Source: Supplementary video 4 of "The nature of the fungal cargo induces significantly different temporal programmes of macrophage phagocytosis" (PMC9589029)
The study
The authors mix thioglycollate-elicited peritoneal macrophages from C57BL/6 mice with different fungi at a 1:1 ratio and film them live by spinning-disk microscopy, to compare macrophage movement, uptake of fungi and phagosome acidification.

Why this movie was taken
It is one of six representative movies. The caption does not name the fungus; from the file order and the round yeast-like cells it is probably Cryptococcus neoformans, but whether wild type (H99, encapsulated) or the acapsular cap59Δ mutant is unsure. No added serum complement or antibody opsonisation is expected. Left panel: LysoTracker Red (orange-red), which marks acidic compartments in macrophages. Middle: transmitted light, showing macrophages and unstained fungal cells. Right: overlay of the two. Single-plane images; the methods state one every 2 min. The printed clock runs from 0 to about 3 h 03 min; imaging began about 30 min after mixing. The scale bar length is not stated.

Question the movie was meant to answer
How do the macrophages and the fungal cells behave towards each other over about 3 h, and what happens to the acidic compartments?

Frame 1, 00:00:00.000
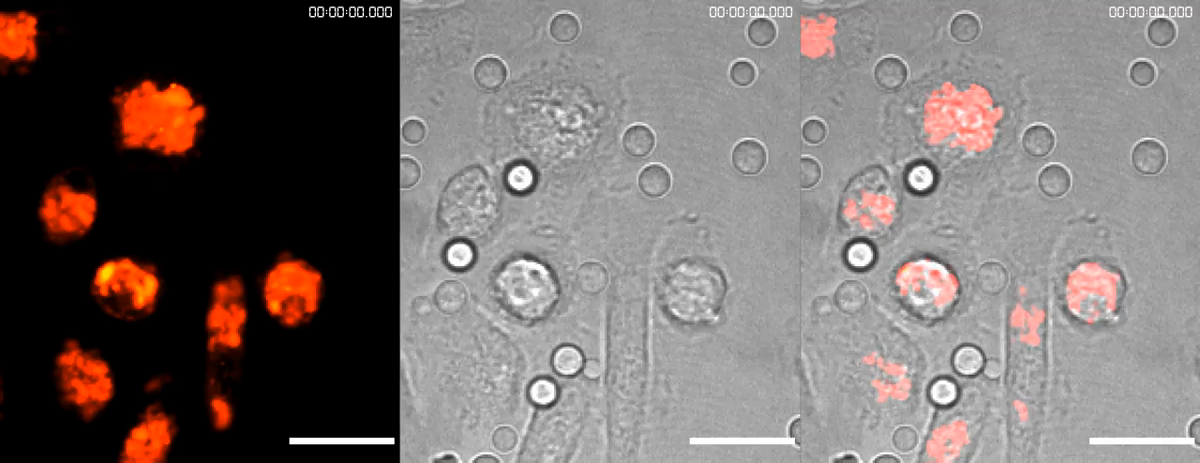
Thioglycollate-elicited macrophages have been mixed with round, unstained yeast, probably Cryptococcus. Normally a macrophage crawls by actin-driven protrusion, binds a particle through surface receptors and engulfs it. The new phagosome then fuses with endosomes and lysosomes while V-ATPase pumps protons in. LysoTracker, a weak base, is trapped wherever the lumen is acidic, so a maturing phagosome should gain signal around or within a yeast-sized body. The experiment tests how far that sequence proceeds. If the yeast are encapsulated, the polysaccharide would hide wall ligands such as β-glucan; in other work, uptake of unopsonised encapsulated Cryptococcus is low, though not absent (PMC5937213, PMC3931709).

About 30 minutes after mixing, the macrophages already hold abundant acidic endolysosomes, packed into clumps in the cell body while the thin spread margins stay unlabelled. They differ in posture: the upper and lower-left cells are broadly flattened, one is stretched into a strip with acidic compartments at separate points along it, and the central and rightmost cells are compact and rounded. The central rounded cell has the brightest individual compartments. Its dark area, like that in its neighbour, could be the nucleus or a non-acidic vacuole; one plane cannot decide. Most yeast lie free, a few beside macrophages, and none is clearly internalised. Among them, a larger yeast with a small partner lies beside the lower-left macrophage. The acidity therefore probably reflects mainly the macrophages' resident lysosomes rather than digestion of yeast.

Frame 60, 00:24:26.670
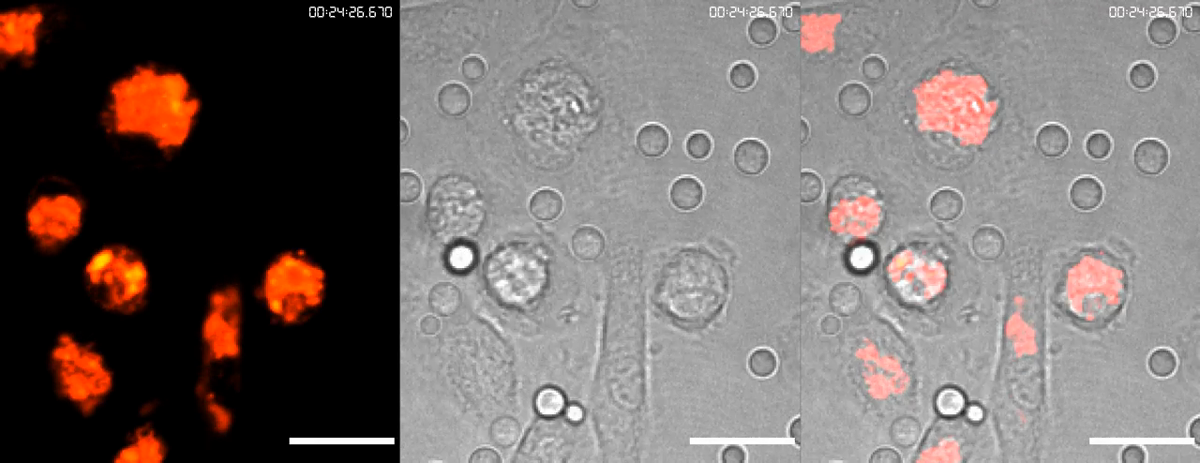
Over these 24 minutes the macrophages meet yeast without engulfing any that can be recognised, so the sequence seems to stall at or before stable binding. A yeast lies against the small left-hand macrophage for much of the interval, shifts away and is back beside it at the end, with no cup closing around it. Another briefly overlies the rightmost rounded macrophage and is gone within minutes, so it was probably above the cell. Masking by a capsule would explain such weak contacts, but so would the lack of opsonins. The free yeast change position, probably by drifting, while the macrophages move only slightly.

Inside the macrophages, acidic compartments rearrange. In the large upper cell they clear from one side, exposing a smooth, rounded region that is probably the nucleus. The elongated cell has a similar clear oval between its acidic clusters. The central cell's brightest compartments fluctuate, suggesting resident lysosome traffic rather than phagosome acidification; no yeast-sized LysoTracker ring has formed.

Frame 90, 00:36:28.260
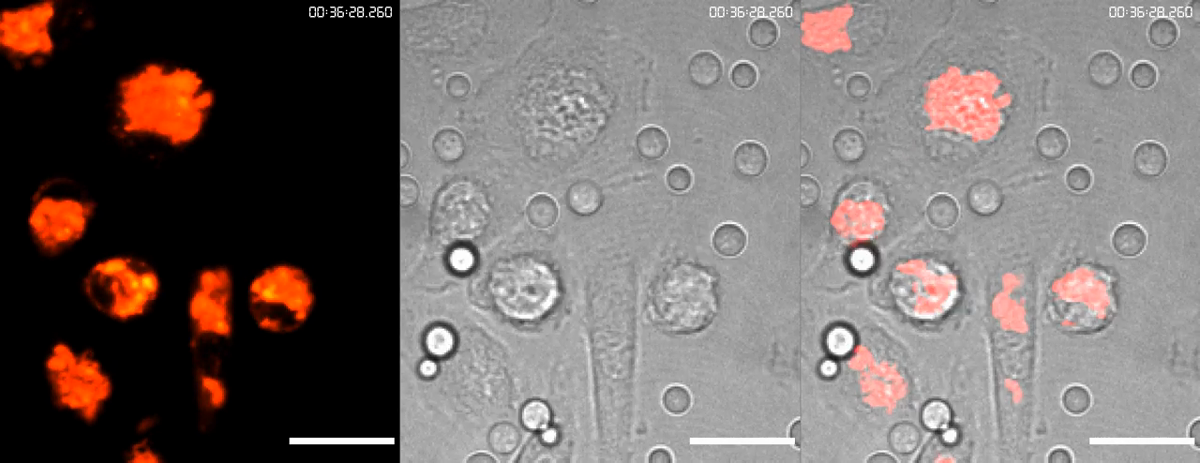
Contact still does not become engulfment: the yeast come up to the macrophages without being wrapped. The yeast touching the small left-hand macrophage leaves, and it or a similar one is at the same spot a few minutes later, so any attachment there is weak and reversible. A large yeast with a small partner, probably mother and bud, has lain beside the lower-left macrophage since the start. Between about 26 and 30 minutes it shifts inward over that cell's edge and both partners become strongly refractile, probably because they now sit higher, on the macrophage's surface rather than beside it. It stays there, yet no cup rises and LysoTracker does not gather around it. Other free yeast shift while the macrophages barely move, so drift probably brings about most encounters.

The macrophages keep moving their lysosomes. In the rightmost cell a LysoTracker-free region opens as the cell becomes compact, fills as it spreads and reopens within minutes, fitting compartments passing over a nucleus or a change in cell shape better than steady phagosome maturation. The central cell's dark region lasts longer and ends bordered by a thin acidic rim; nucleus, non-acidic vacuole or yeast-containing phagosome all remain possible, though no yeast wall is visible inside it.

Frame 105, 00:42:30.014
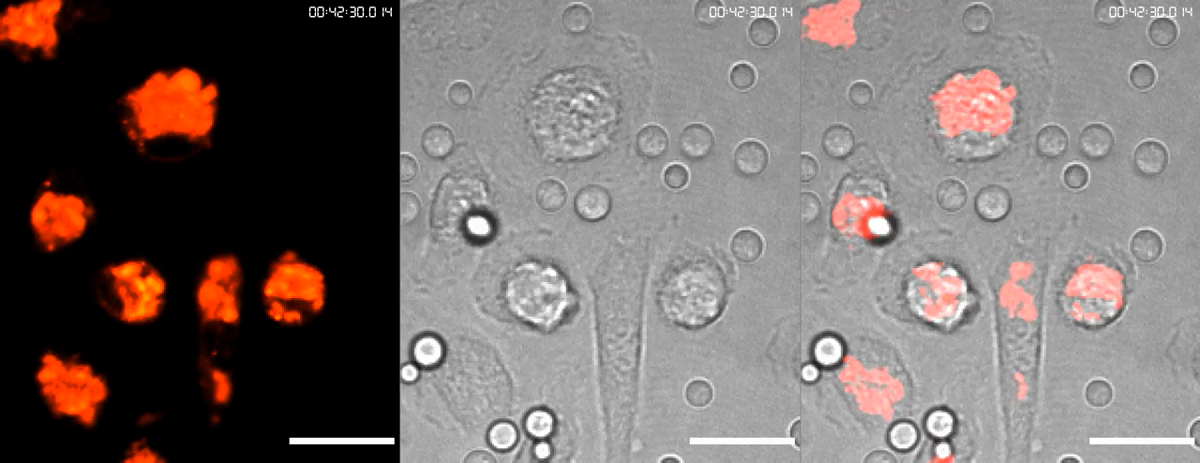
The macrophages still have not engulfed any yeast recognisably, but one encounter now looks more like loose tethering than chance passage. At successive time points the yeast at the small left-hand macrophage lies below it, at its upper edge, over its body, then at its right side. If this is the same yeast, it is moving around the cell without being held by a cup. Its strong refraction suggests it sits at a different height from most free yeast, perhaps on the dorsal surface. The probable mother-bud pair also stays near the lower-left macrophage, shifting slightly outward.

The rightmost macrophage changes its thin margin within minutes, suggesting actin ruffling, while its LysoTracker-free gap shrinks and then reopens as a band. In the central cell the thin acidic rim does not persist, and the dark region ends open on one side, weakening the phagosome interpretation. The large upper cell's clear zone gains a faint acidic outline, consistent with lysosomes around a nucleus, though a vacuole remains possible.

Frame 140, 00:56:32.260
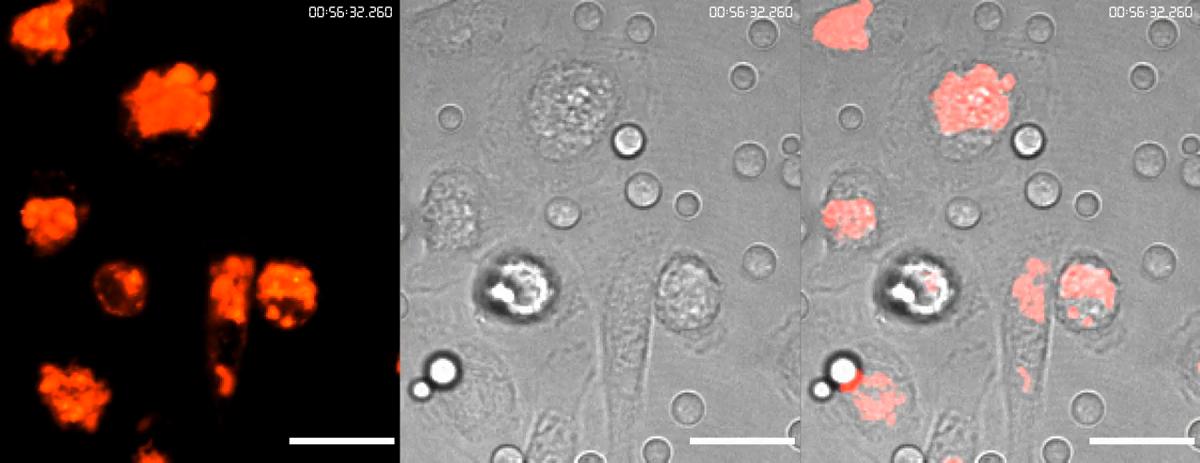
The central macrophage now has the closest yeast contact so far. The yeast beside the small left-hand macrophage slips to its lower edge; by 48 minutes it, or a similar one, lies between the two cells, and by 50 minutes it touches the central cell. It is still there at 52 minutes and overlaps the cell's edge at 54. By 56 minutes it is no longer seen separately, and a bright body lies within the central cell's outline. This could be a yeast on the dorsal surface or in early uptake; no cup is resolved, so engulfment is not established.

The central cell also becomes strongly refractile, while its LysoTracker profile shrinks and dims to a thin rim with one bright cluster. It is probably rounding up or lifting through the focal plane, so lost acidity need not be the cause. The dark region was present before contact, so it is unlikely to be a new phagosome around this yeast.

A second contact begins at the large upper macrophage: a yeast long present near its spread margin turns strongly refractile at the edge of the cell body by 56 minutes, probably because it now rides on the cell. The mother-bud pair moves slightly further inward on the lower-left macrophage, so that the larger yeast begins to overlap the acidic cluster, without an acidic ring.

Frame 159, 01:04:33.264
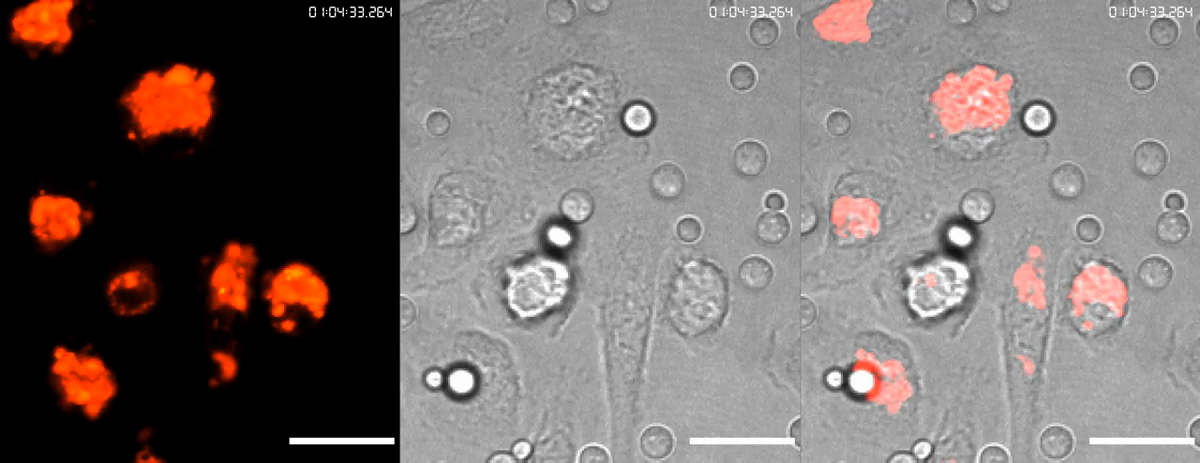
The yeast at the central macrophage comes away rather than going in. The bright body within the cell's outline reaches the cell's upper margin by about 60 minutes, bulges past it by 62, and now lies outside, still touching. This weakens the early-uptake reading in my last note: the body was probably a yeast riding on the dorsal surface. *Cryptococcus* can be expelled alive from macrophages (vomocytosis), but there was no clear internalisation beforehand, so loose surface attachment is the simpler explanation.

The central macrophage stays rounded and refractile after this separation. Its acidic compartments partly cover the dark region, then return to a thin rim with one cluster, so that dark space did not hold the departing yeast. The rightmost macrophage's gap likewise fills and reopens without yeast contact, which fits ordinary lysosome traffic.

The mother-bud pair shifts further inward over the lower-left macrophage, and its larger cell now overlaps the edge of the acidic cluster. No LysoTracker ring surrounds it, so it may simply lie on top.

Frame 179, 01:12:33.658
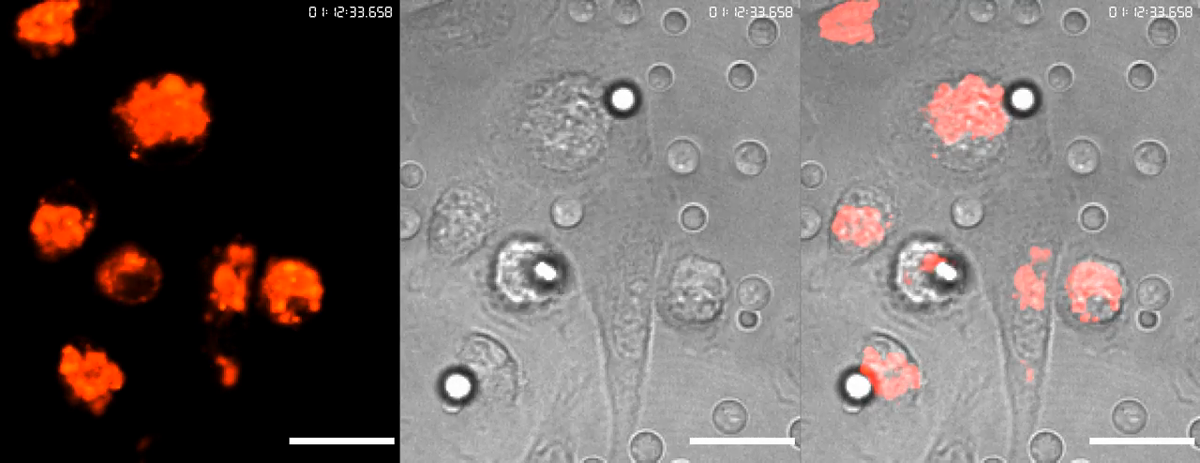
The central macrophage keeps its yeast on a loose tether, so my last note made the separation sound more final than it was. If it is the same yeast, it sits just off the upper edge, overlaps that edge at 68 minutes, swings to the side by 70, and now lies over the cell again. Such movement suits weak surface attachment better than a phagosome. LysoTracker gives no sign of a ring closing around it; instead the cell's acidic profile broadens and its dark region is partly covered, then reopens. Renewed lysosome spread or a change in cell height could cause this.

The refractile yeast that has stayed at the large upper macrophage's edge since 56 minutes moves up its flank, becomes still more refractile by 66 minutes and overlaps the cell body by 70, without a visible cup. The yeast on the lower-left macrophage also stays, but its small partner disappears from view, by rotation or detachment.

The small left-hand macrophage gathers its lysosomes to one side, leaving scattered acidic vesicles around a clear zone, probably the nucleus.

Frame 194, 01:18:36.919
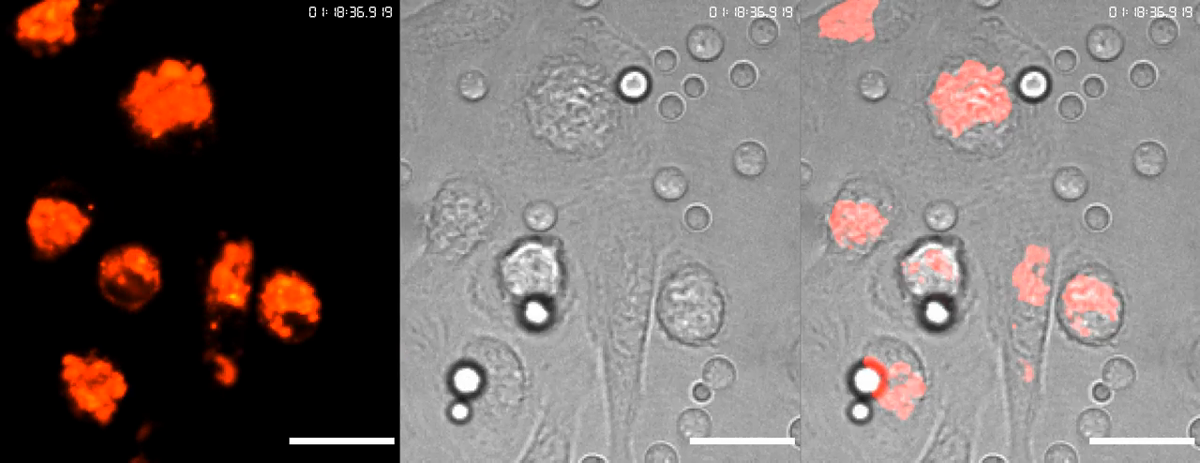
The central macrophage still holds its yeast only at the surface. Over six minutes the yeast, if it is the same one, slides from over the cell to its lower right edge, lies outside by 76 minutes, then moves around to the lower edge, still touching. No cup follows it. The cell's acidic compartments instead regroup on the opposite side as brighter clusters, leaving the LysoTracker-poor region facing the yeast, so lysosomes are not being delivered to the contact. The cell also becomes less refractile and less evenly round, perhaps settling or beginning to respread.

The lower-left macrophage's yeast regains a small partner by 76 minutes, making rotation or a focus change likelier than detachment, though a new neighbour is possible. The crescent in the overlay is the acidic cluster lying under the yeast's dark refractile edge; LysoTracker alone shows no enclosing ring.

At the upper macrophage, the yeast edges outward, again suggesting weak attachment. The rightmost cell's lysosome-poor gap persists without a recognisable yeast inside.

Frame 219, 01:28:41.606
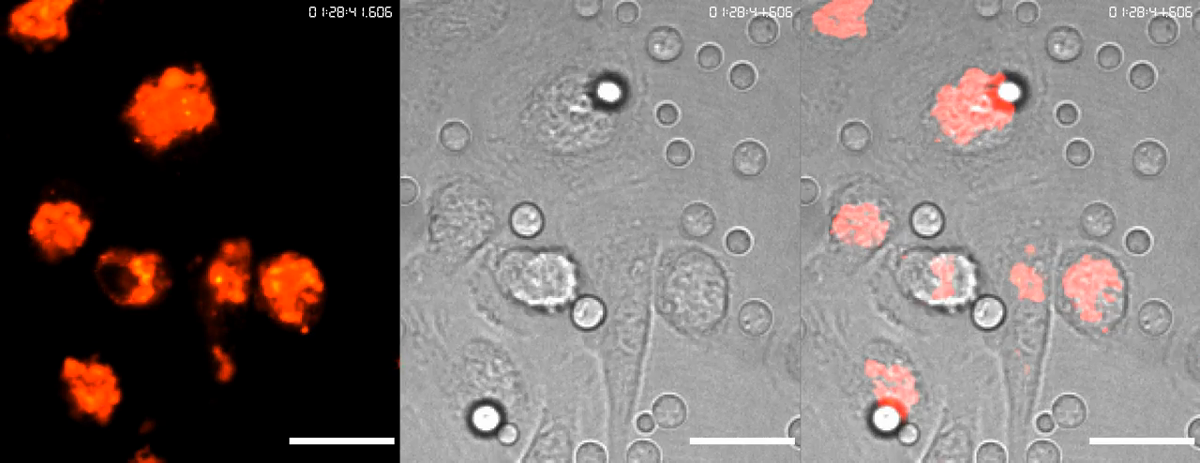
The macrophages still hold yeast at the surface without taking them in. The upper macrophage's yeast slides down its flank, then by 88 minutes lies over the cell body. LysoTracker shows no ring or yeast-sized gap beneath it, and the bright acidic puncta that appear in this cell are scattered rather than gathered at the yeast, so it is probably riding on top.

The central macrophage rounds up and its acidic signal dims at 80 minutes, then it recovers and elongates, consistent with renewed spreading. Its yeast swings to the right, separates slightly, and ends back at the lower right edge. The acidic compartments now lie on the yeast-facing side, opposite to before. With no cup present, this looks like lysosomes repositioning around the dark, thin-rimmed region as the cell changes shape, rather than delivery to a phagosome.

The lower-left pair travels together to the macrophage's lower edge by 82 minutes, supporting a mother and bud. The rightmost macrophage's gap shrinks, reopens and largely fills, arguing against a stable vacuole.

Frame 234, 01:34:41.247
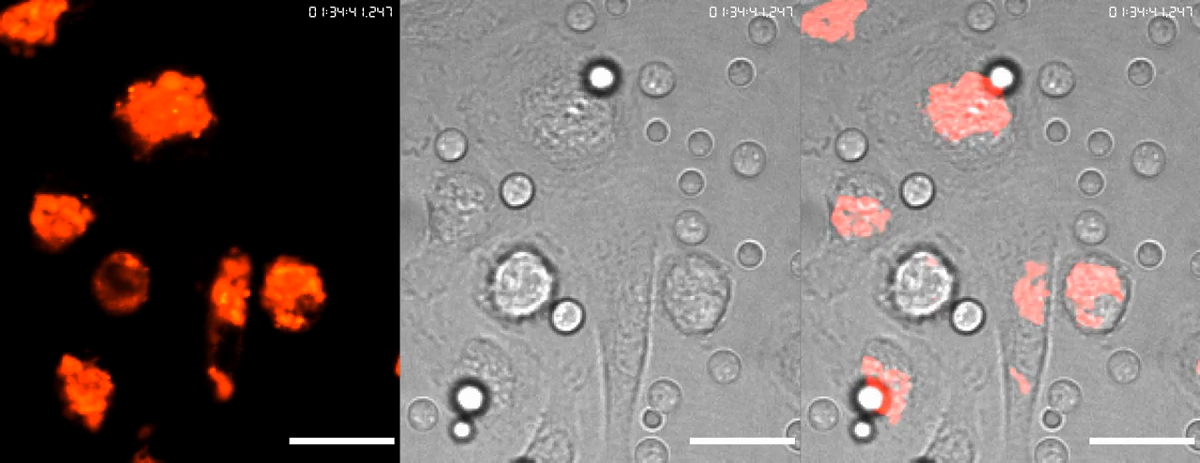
The central macrophage rounds up again, so the respreading I inferred last time did not last. It becomes rounder by about 90 minutes and nearly circular and strongly refractile by 92, probably as it loosens its adhesions and its cortex contracts. Its LysoTracker signal changes from a bright one-sided cluster to a dim ring following the cell outline. That ring is as wide as the cell, not the yeast, so it probably shows lysosomes spread around a central nucleus or vacuole rather than an acidified phagosome. Lifting out of the focal plane could explain the dimming, though early cell stress with lost acidity is possible. The yeast stays at its lower right edge throughout, outside and without a cup.

The other contacts also remain superficial: the upper macrophage's yeast slips outward and then around to its upper margin, while the mother-bud pair turns and shifts inward over the lower-left macrophage. In the elongated macrophage, acidic compartments now outline a clear oval, probably the nucleus, and the rightmost cell's gap reopens.

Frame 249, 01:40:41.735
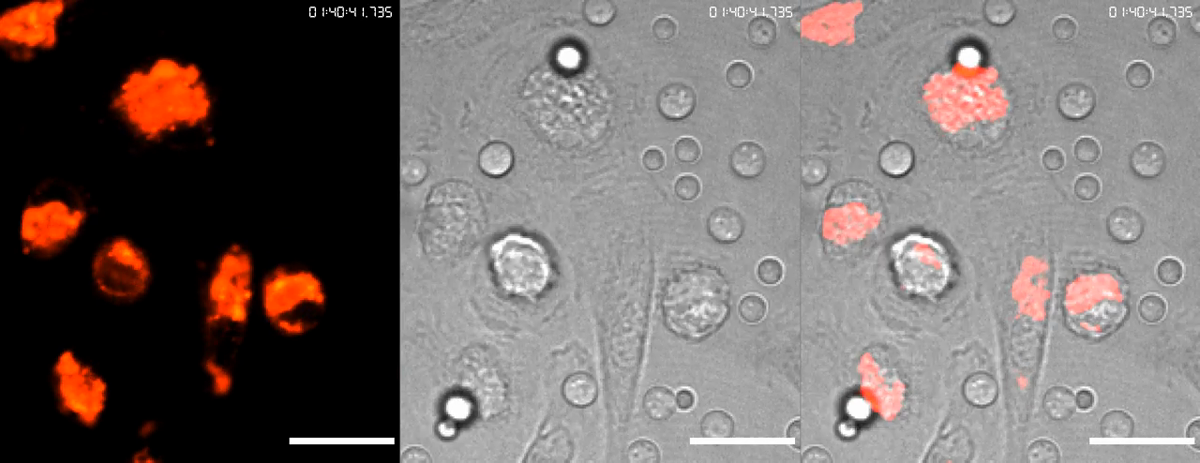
The central macrophage loses its yeast without engulfing it. The yeast is still at the lower right edge at about 96 minutes, but by 98 it has come away and looks less refractile, as if it had dropped to another height, and by 100 no yeast touches the cell. A contact that lasted tens of minutes, if this was one yeast throughout, therefore ends by simple release, which fits weak binding without a phagocytic cup.

This macrophage's LysoTracker signal recovers from a dim ring to a brighter cluster on one side with a thin rim. The earlier dimming therefore probably reflected rounding or focal height rather than lasting loss of acidity. The dark region outlives the yeast's departure, so it was not that yeast's phagosome. The cell's edge also becomes less evenly round, suggesting renewed ruffling or blebbing.

The upper macrophage's yeast slides over the cell to its top margin, and the lower-left pair turns in place; neither gains an acidic ring. In the rightmost macrophage, lysosomes part into a larger crescent-shaped gap, probably beside the nucleus.

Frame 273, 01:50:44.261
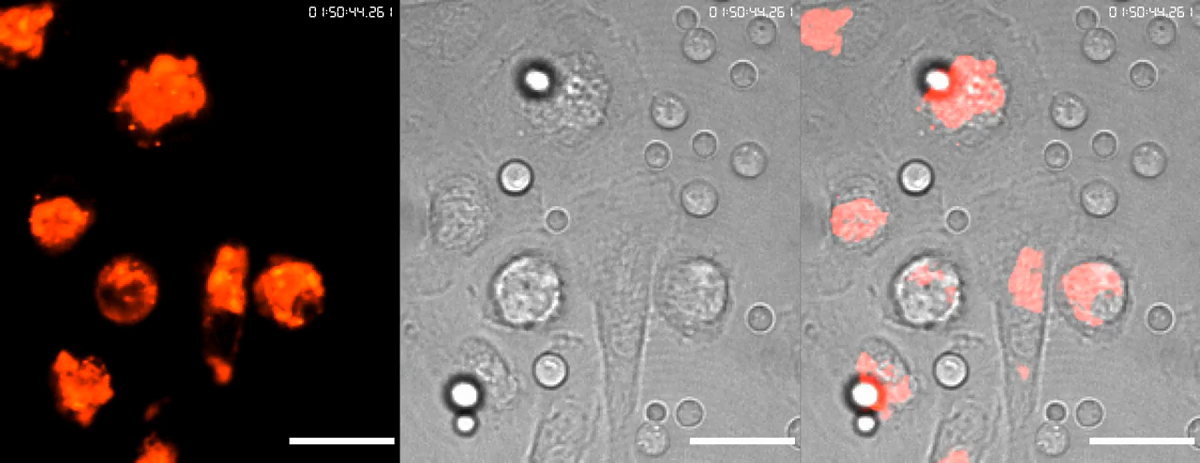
The central macrophage stays rounded after losing its yeast, so ongoing contact is not what keeps it in this state; weakened adhesion with a contracted cortex, or early stress, remains possible. Its LysoTracker signal falls to a dim rim by 104 minutes, brightens at 106 as acidic compartments spread across the dark region, then ends as a speckled rim with strands inside. The dark area is thus repeatedly crossed and divided, which fits lysosomes moving over a nucleus better than one large vacuole or phagosome. The signal's recovery again argues against lasting loss of acidity.

The upper macrophage's yeast moves from the top margin onto the cell's flank. A few acidic vesicles appear near the lower edge of the main lysosome mass, away from that yeast, so they are probably not targeted to it. The lower-left pair rides inward over its macrophage, turns and returns to the edge, still without a cup or acidic ring. The rightmost cell's gap nearly fills at 104 minutes, then reopens, continuing its lysosome traffic.

Outside the macrophages, a free yeast near the upper macrophage shows a small bright tip on its wall at about 106 minutes, possibly an emerging bud.

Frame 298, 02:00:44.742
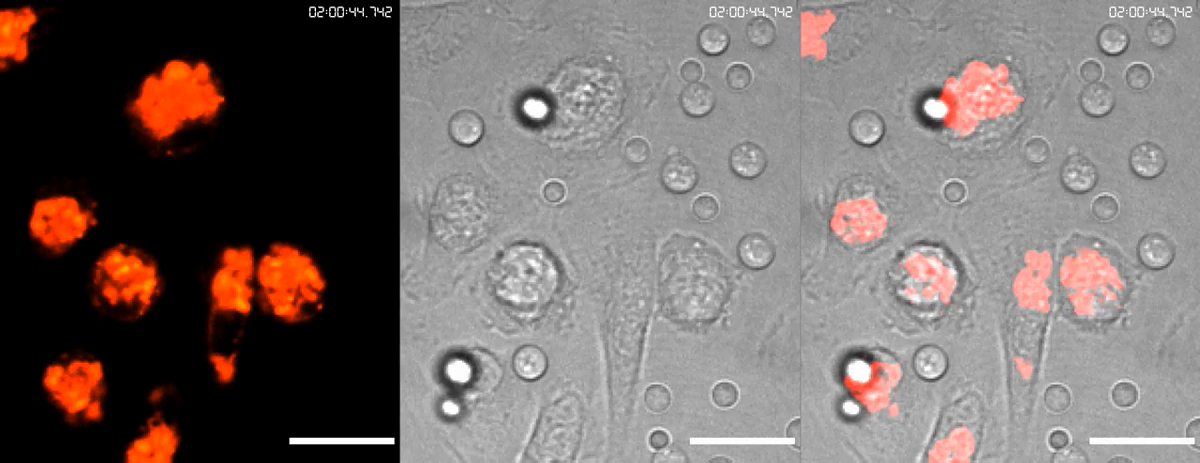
The central macrophage brings its lysosomes back across the cell body and probably starts to respread. Its dim LysoTracker rim gives way by 112 minutes to a bright one-sided cluster, which by 120 minutes has broken into many separate acidic compartments that largely fill the former dark region. Over the same period it becomes less refractile, with an irregular thin margin around it. Acidity is therefore retained, and a persistent large vacuole or phagosome looks still less likely.

The rightmost macrophage's gap sharpens at 112–114 minutes, then fills as its thin margin broadens, consistent with lysosome redistribution during spreading. No yeast appears inside.

Surface contacts persist without engulfment. The upper macrophage's yeast slides over the cell by 114 minutes and returns to its flank, while the lower-left pair turns and crosses its macrophage's acidic cluster before moving outward. The free yeast that showed a tip at 106 minutes carries a distinct small protrusion at the wall from 112 to 120 minutes. It moves with the yeast and has grown, so it is probably a bud, and this yeast is alive and dividing outside the macrophages.

